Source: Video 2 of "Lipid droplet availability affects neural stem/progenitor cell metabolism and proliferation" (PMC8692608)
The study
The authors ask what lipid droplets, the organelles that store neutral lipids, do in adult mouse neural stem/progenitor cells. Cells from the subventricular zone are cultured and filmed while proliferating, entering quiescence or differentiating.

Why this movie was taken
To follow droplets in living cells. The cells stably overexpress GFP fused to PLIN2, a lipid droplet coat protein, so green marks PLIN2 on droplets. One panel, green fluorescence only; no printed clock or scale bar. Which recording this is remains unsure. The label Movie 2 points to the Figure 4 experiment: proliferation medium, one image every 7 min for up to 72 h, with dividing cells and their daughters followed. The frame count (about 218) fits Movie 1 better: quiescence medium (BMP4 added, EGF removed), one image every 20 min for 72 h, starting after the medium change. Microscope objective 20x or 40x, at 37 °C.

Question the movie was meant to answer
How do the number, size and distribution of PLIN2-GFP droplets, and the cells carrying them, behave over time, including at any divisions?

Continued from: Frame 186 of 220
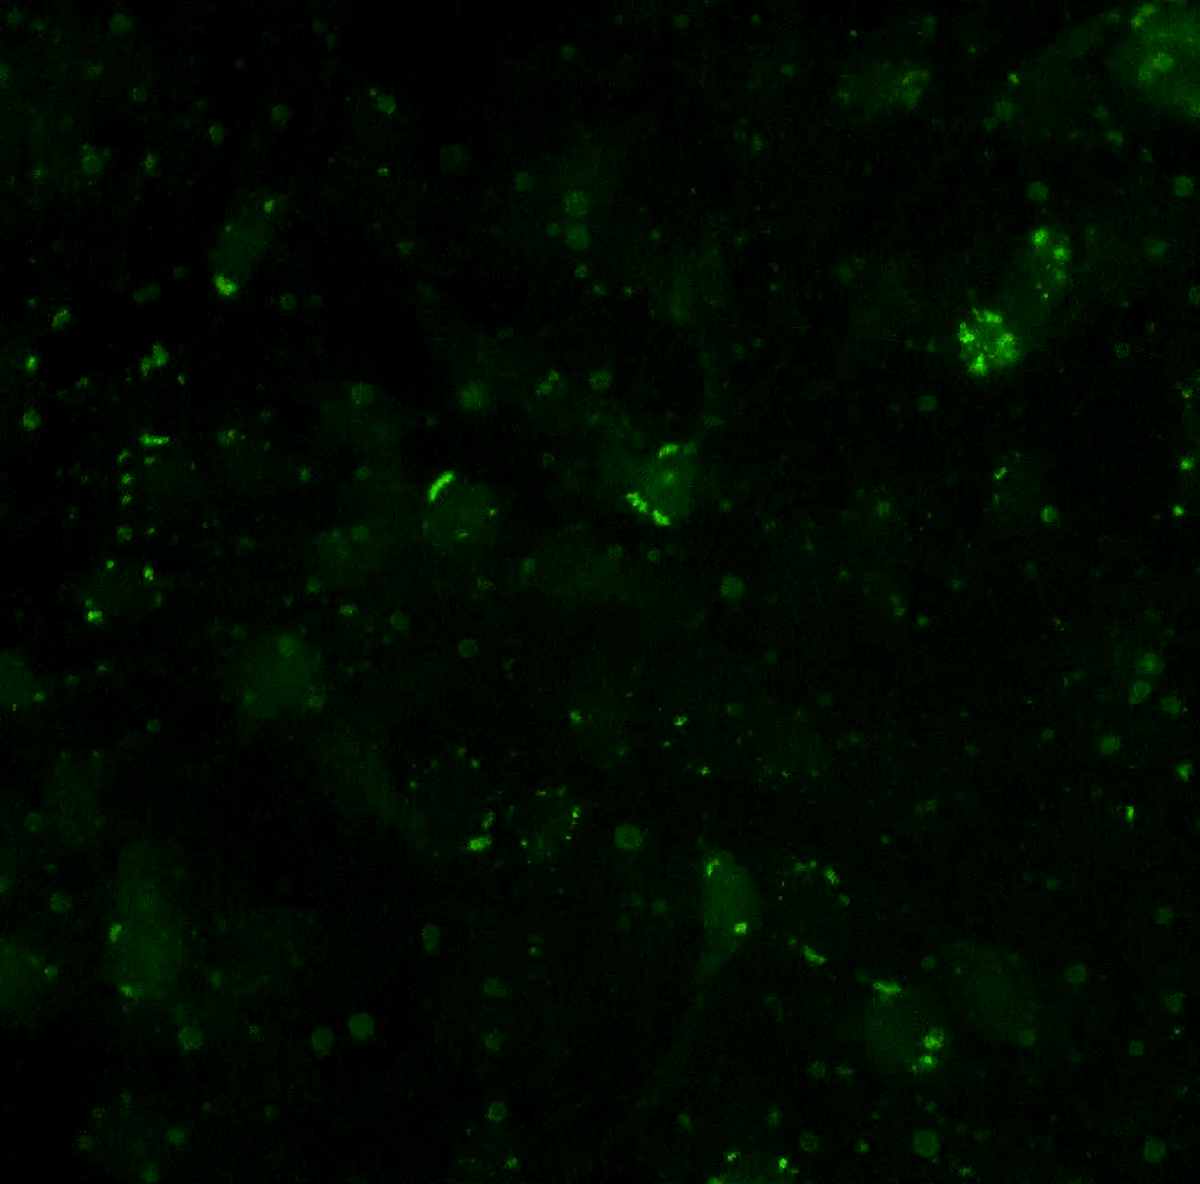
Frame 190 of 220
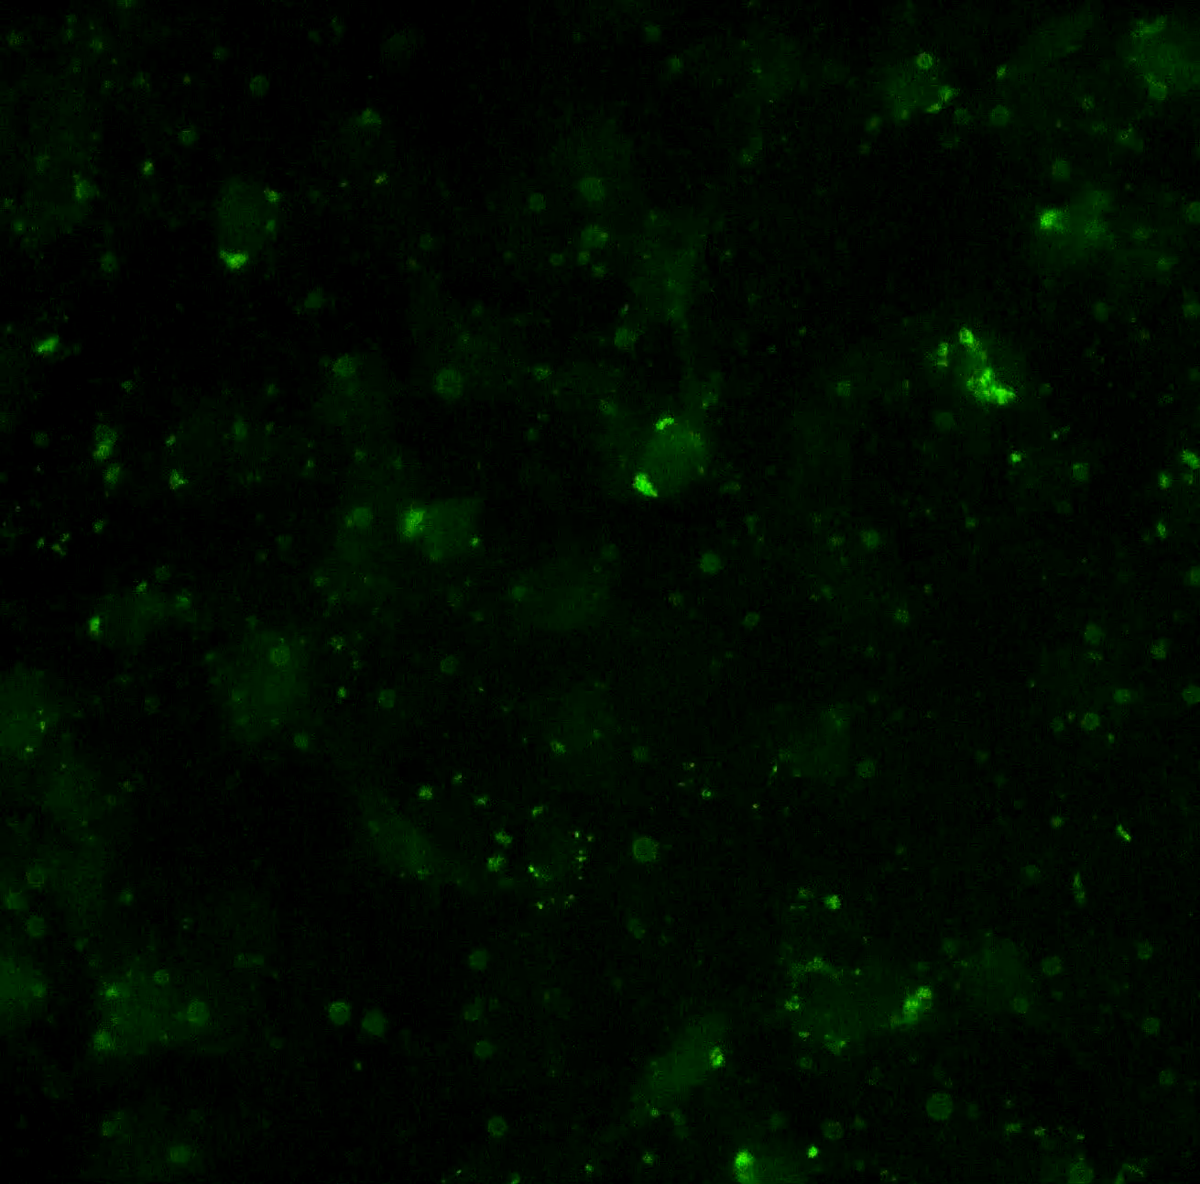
The two daughters of the recent division are re-establishing polarity and repositioning the droplets each received. The upper daughter moves farther away, and its few spots gather from around the body into a small cluster on one side, toward its sister. The lower daughter keeps its droplets spread around a compact body until frame 187, then draws them into a one-sided mass and finally an oblique band. The lower daughter still holds the larger visible store as both change shape, so unequal inheritance looks firmer, although PLIN2 signal does not measure lipid. Renewed microtubule organisation after mitosis could drive this clustering.

The central carrier quickly gathers separate droplets into one patch by frame 187, with a smaller spot at the opposite side, then holds this arrangement, so regrouping can be fast and its result stable.

The lower carrier's body follows its process away, and its bright droplets end up at the rear. The body probably moved past them, so droplet position can switch during a single migration step.

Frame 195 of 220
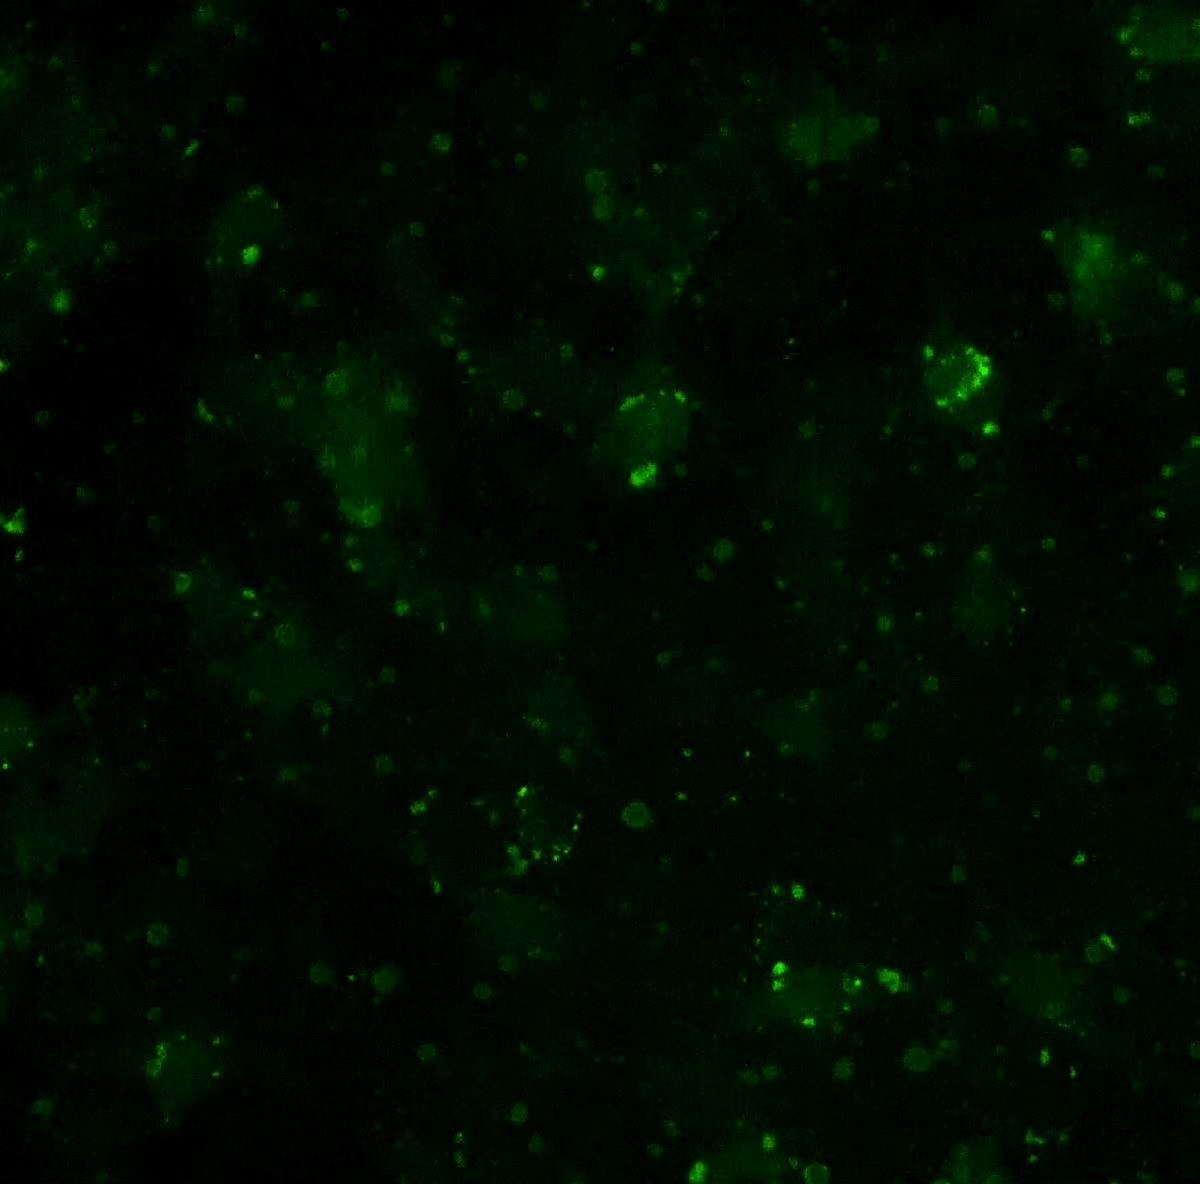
The larger-store daughter shows again that droplet clustering is reversible. Its oblique band loosens into many spots by frame 192 and becomes an incomplete ring around a dim centre, probably the nucleus, by frame 195, leaving one small group just outside. The visible store stays large throughout, so redistribution along the cytoskeleton explains this better than droplet loss and regrowth. The probable sister's cluster instead shrinks to a small spot on the side of its body while its haze brightens. PLIN2 leaving shrinking droplets could do this, but rounding or focus could too, so the widening contrast between the daughters is not evidence that one is consuming lipid faster.

The central carrier keeps its rear patch as its body shifts toward its now-fading process, but the smaller spot on the leading side spreads into an arc of droplets. The stability I noted earlier therefore applies mainly to the rear patch, which suggests that droplet groups within one cell can be anchored differently.

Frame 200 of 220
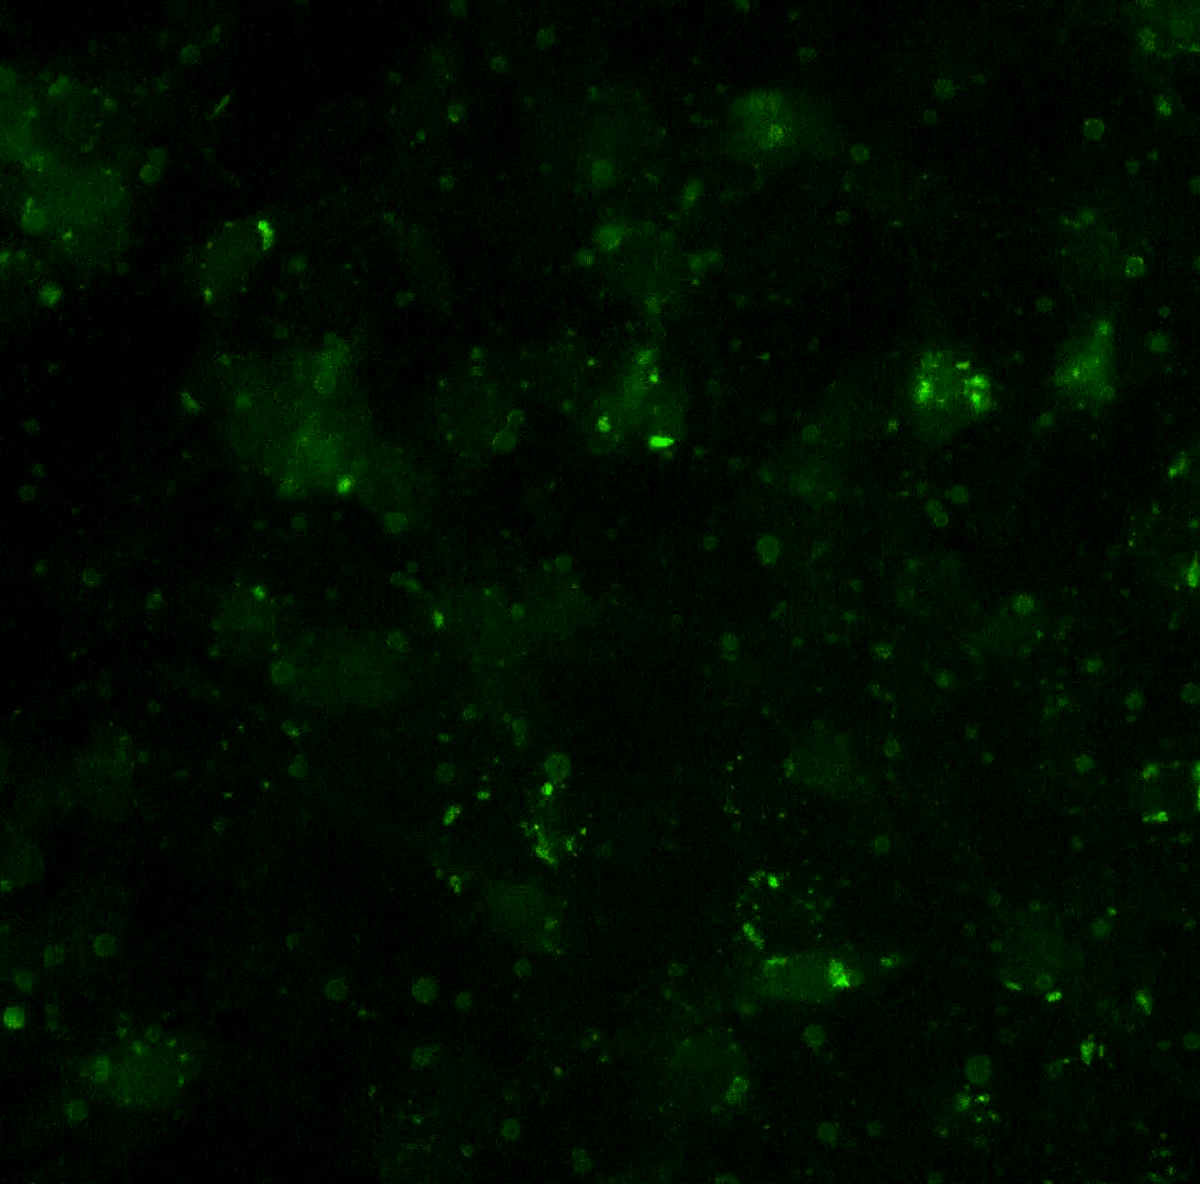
The progenitors are rearranging their droplets at different rates within single cells, with no confirmed division in this interval. In the larger-store daughter, the incomplete ring breaks into scattered spots and then, by frame 198, into two groups flanking a dimmer centre, probably the nucleus. The cell stays nearly in place and keeps a large visible store, so droplets can redistribute without migration. The two groups alone do not indicate a new division, since the body neither elongates nor narrows. Its probable sister elongates and moves until it lies beside it, still hazy with few distinct droplets.

The central carrier's rear patch persists as a compact bar while its leading arc separates into spots, strengthening the case that the rear group is more firmly held. In a cell on the far side, by contrast, a bright cluster passes stepwise along the margin to the opposite end, either carried along the cytoskeleton or left behind as the body shifts past it.

Low in the field, one of two touching carriers gathers its droplets toward one end as its body lengthens.

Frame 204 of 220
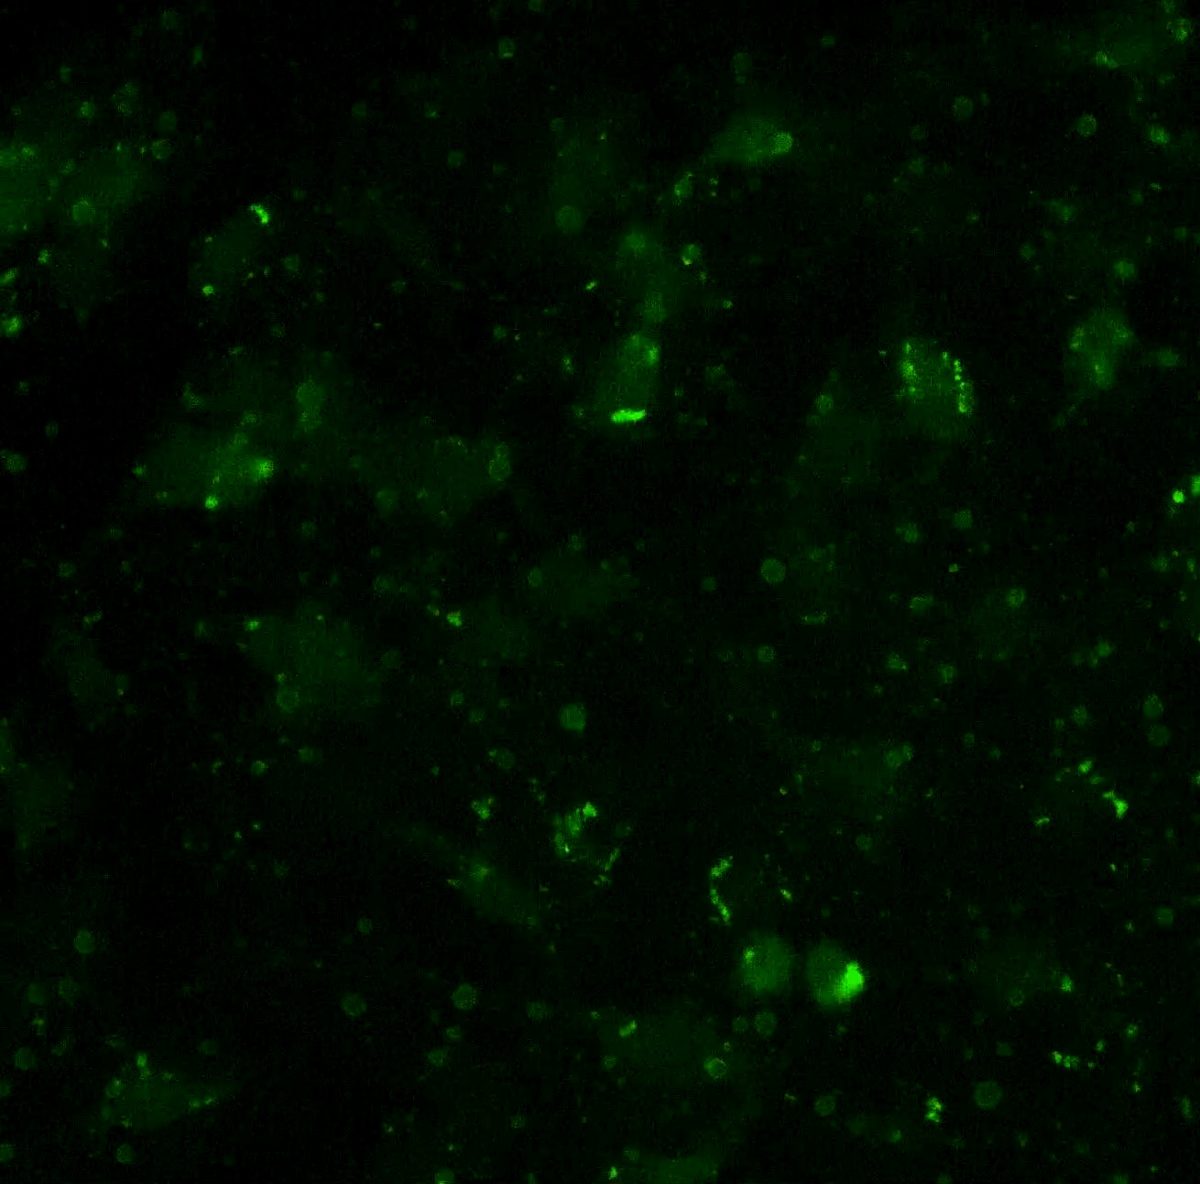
One of the two touching carriers low in the field divides, giving the clearest example yet of unequal droplet inheritance. Its droplets already sit mainly at one end; by frame 203 the body shortens and its PLIN2 haze brightens, consistent with mitotic rounding. By 204 two round bodies lie apart with a dark gap between them. One keeps the bright cluster and about three-quarters of the droplet-like signal, the other only a small spot within its haze. The cleavage plane probably formed across the long axis and missed the cluster, so droplet position before mitosis would set each daughter's share. The other carrier keeps its own droplets alongside, so it is not one of the pair. Rounding and splitting within one or two frames, as in the earlier divisions, fits 20-min sampling much better than 7-min, at which these steps would be implausibly fast.

In the central carrier, a second spot joins the rear patch, forming one bar: the anchored group can also gain droplets. The larger-store daughter's flanking groups resolve into rows of small droplets, confirming clustering rather than fusion there.

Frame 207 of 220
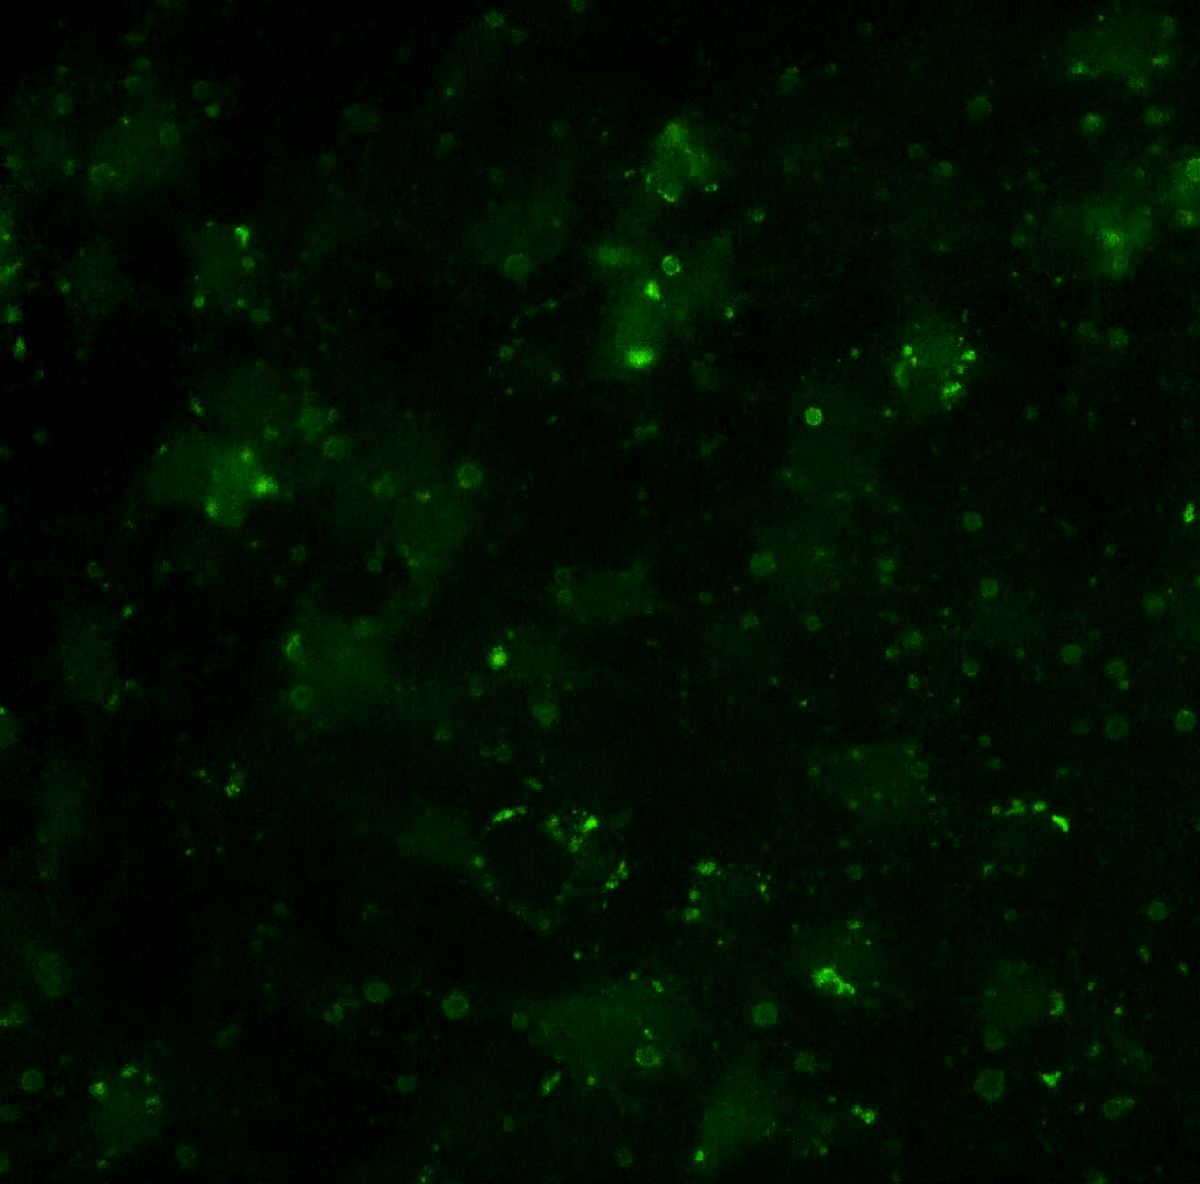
The division low in the field ends quickly: by frame 205 the rounded daughters have respread, and the droplet-rich one keeps the inherited cluster. Its concentrated PLIN2 haze falls as the cluster resolves into a few joined spots with little displacement, so the large share was not just glare from a rounded body. The droplet-poor daughter becomes too dim to separate reliably from its hazy neighbours, so the unequal split holds at division, but its later fate cannot be judged. The neighbouring carrier's crescent loosens into scattered spots, showing that regrouping does not require division.

The central carrier advances with its bright droplets still at the rear. The bar shortens into a compact patch, so the anchored group keeps its position while changing shape. In the larger-store daughter, rows of small droplets gather into fewer clumps around the body, probably by cytoskeletal transport; fusion cannot be excluded. A hazy cell beside it, possibly its sister, moves away.

